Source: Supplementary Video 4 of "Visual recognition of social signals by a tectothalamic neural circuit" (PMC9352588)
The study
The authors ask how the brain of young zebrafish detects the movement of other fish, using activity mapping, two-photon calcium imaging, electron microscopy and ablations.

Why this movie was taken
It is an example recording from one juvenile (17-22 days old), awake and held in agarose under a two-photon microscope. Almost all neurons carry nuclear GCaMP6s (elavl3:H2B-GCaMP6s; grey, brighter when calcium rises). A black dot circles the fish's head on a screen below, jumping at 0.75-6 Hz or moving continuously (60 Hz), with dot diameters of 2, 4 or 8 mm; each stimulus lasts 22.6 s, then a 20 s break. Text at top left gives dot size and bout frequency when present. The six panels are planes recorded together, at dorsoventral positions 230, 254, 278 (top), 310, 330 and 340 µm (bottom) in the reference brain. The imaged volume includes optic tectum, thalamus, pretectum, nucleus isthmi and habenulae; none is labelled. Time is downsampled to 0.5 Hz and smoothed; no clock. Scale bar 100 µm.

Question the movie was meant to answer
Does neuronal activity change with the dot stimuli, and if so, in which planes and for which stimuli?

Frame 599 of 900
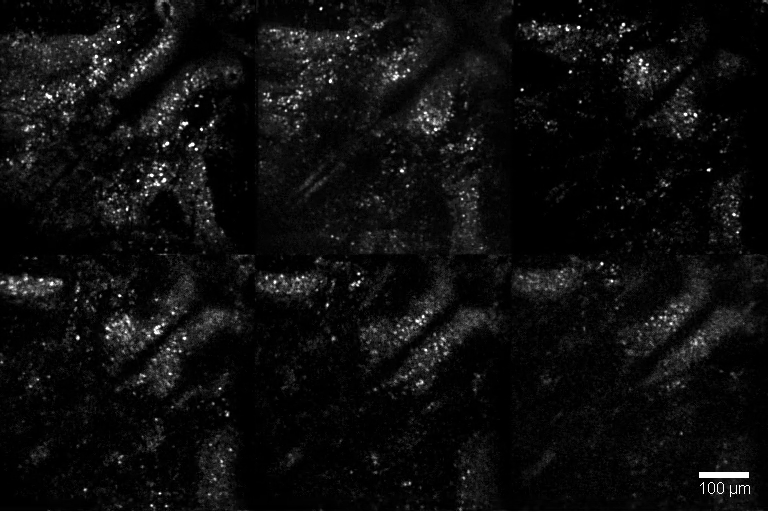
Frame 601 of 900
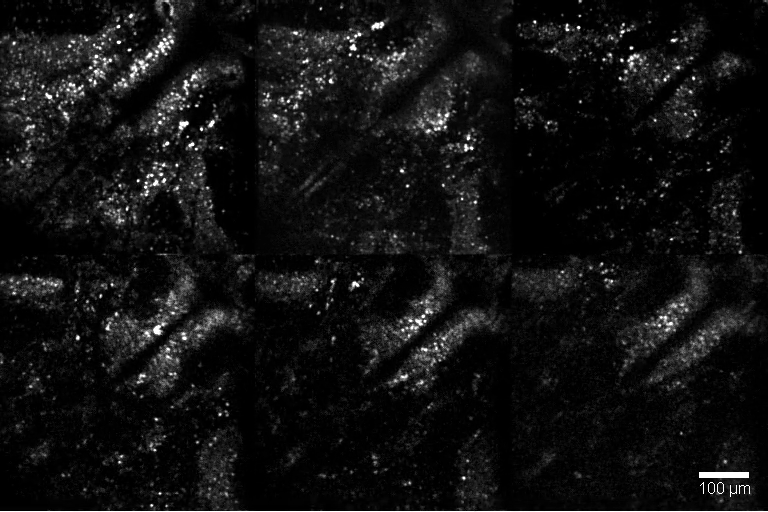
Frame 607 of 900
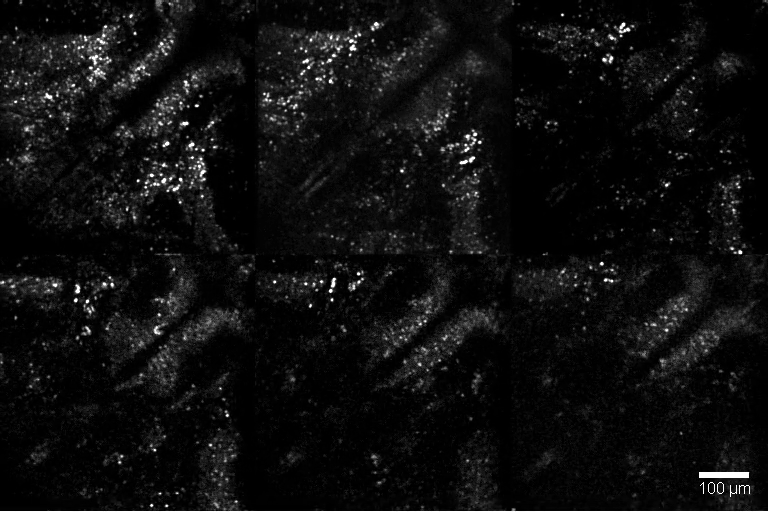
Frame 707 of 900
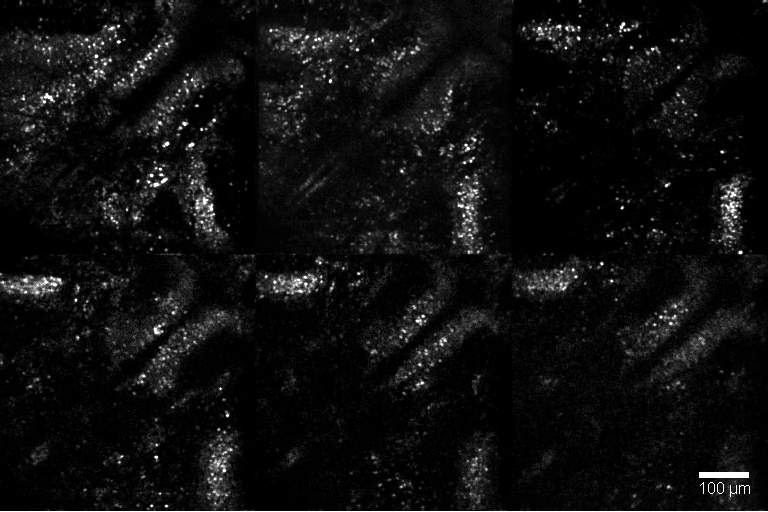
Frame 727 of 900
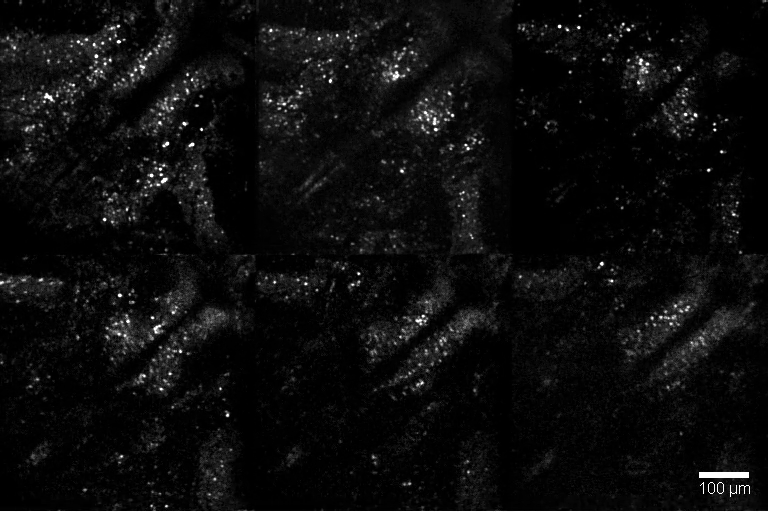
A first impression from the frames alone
One midline group is still strongly bright well after a slow 8 mm dot has ended. Seen: the 8 mm, 1.5 Hz label runs to about 661, yet at 668, about 14 s later, one group is nearly as bright as during effective dots such as 591. The partner is weaker and both outer bands are quiet. At 859-860 a group is again bright without a dot, and on the other side. After other effective dots the groups are much dimmer at a similar delay (437). The labels appear to lag the real stimulus, which would make the delay longer. Inference: this may be persistent firing or later reactivation, a possible short memory trace of bout-like motion, rather than passive calcium clearance.

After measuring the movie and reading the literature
Late glow is mostly the dot's second pass
A cluster of thalamus cells in one young zebrafish stays bright after the on-screen label vanishes, most likely because the circling dot had just passed that side again, the labels run early there and the calcium sensor fades slowly, although this tail is somewhat larger than in the fish's other trials.

What could not be tested comes first: there is no stimulus log, raw trace or behaviour record, and only one fish. One test I could run went partly against me. Predicting the thalamic signals from the tecta, event by event, leaves this event with the largest late excess of 19, in both midline groups.

The bright cluster at 668 is real. It is one of a pair of midline groups, taken as dorsal thalamus from position and preference for bout-like dots. It is still rising when the label disappears after 661, peaks at 665 and is about a fifth of its peak by 677. Motion and saturation do not account for it.

Its timing is mostly explained by the stimulus. The dot makes one lap around the fish in 22.6 s, starting at the left or in front, in either direction. Tectal band A lights early and again late in most laps; band B lights once, in the middle. Group A's last peak lies within 1.5 frames of band A's last bump in 15 of 21 bout-like events, and follows group B's in 17 of 21. Here the gap is 0.6 frame. A last peak after the label has gone occurs in 12 of 21 events, so a one-sided glow after the label is usual on this side. That the dot physically stood on that side is inferred.

The delay is inflated by the labels. The last tectal peak comes 9.4, 10.6 and 12.2 frames after label onset in recordings 1, 2 and 3 (p = 6e-5, first against third), with the lap interval constant. The first reader thought the labels late; relative to tectum they are early here. Frame 668 is about 6 s, not 14 s, after the last tectal peak. At that delay 63% remains, against 55±14% in 17 other events; at 12 s, 40% against 18±11%. A 7 s sensor constant with 4 s smoothing gives 30-45%; with 2 s smoothing it falls short, at 23-30%. So the peak is ordinary, and the tail is slightly large. A memory trace is not needed, but a small extra component is not excluded.

The paper plots the same kind of response: two peaks to 1.5 Hz dots, the later near stimulus end, then a tail (Extended Data Fig. 5d), and slow falls in Fig. 4f. It pools the sides.

At 859 group B rises again after the lap. This happened once after a bout-like dot; B also rose at 391 after an ineffective one. The cause is untested. Offset cells are known in Danionella thalamus, but one event does not show them here.

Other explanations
Persistent firing or memory trace adding to the tail: FOR, highest level at label +7 (1 of 18), +6 residue 2 SD high, largest late residual in both groups (1 of 19). AGAINST, A's peak is on schedule with the second tectal bump, 7-9 s decay plus smoothing can give the tail, and A falls steadily to 0.18 by 681; the event was picked because it looked long. About 8%.
Spontaneous, arousal or motor-linked extra activity at 663-669: FOR, the excess is in both groups and off-stimulus events occur in B (391, 859). AGAINST, A rises on schedule. About 10%.
Display artefact, drift or splice: AGAINST, no shift, joins are at 299/301 and 599/601. About 2%.
For 859 separately: spontaneous or motor-linked about 60%; offset response about 10% (one event, about 8 s after the last tectal peak); stimulus-related about 30% (tectal band B has a shoulder, 0.47 at 857).

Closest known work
Nearest: PMC9352588 (opened): same cells and stimuli; Extended Data Fig. 5d plots late double peaks and tails. Left as new: only the left-right ordering within the lap, which follows from the stimulus, and one unexplained re-rise at 859. PMC13736696 (opened by passages): Danionella tectum and thalamus have cells (702 social-offset thalamic cells, 12 fish) responding to disappearance of biological-motion stimuli; same sensor and region, but a true offset response, not one late event. PMC6557330, PMC6021757, PMC8075578 (abstracts only, not opened): sustained pursuit via nucleus isthmi; spontaneous tectal activity.

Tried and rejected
Peaks flagged off-stimulus at 225-231 and 767-769 were rejected: first/last tectal peaks were mis-assigned at 225 and 759. Rises at 301 and 601 are recording starts. Half-rise onset timing was noisy and replaced by tectal peak timing. B's last peak matches its own tectal band less well: 12 of 21 within -4 to +1 frames, so I make the lap claim for A only. Late exponential fits (9-19 s; 19 s for A at 653, longer than the 7 s sensor constant) go against me at face value but run into baseline and the next stimulus. Noise autocorrelation did not settle sigma's unit.

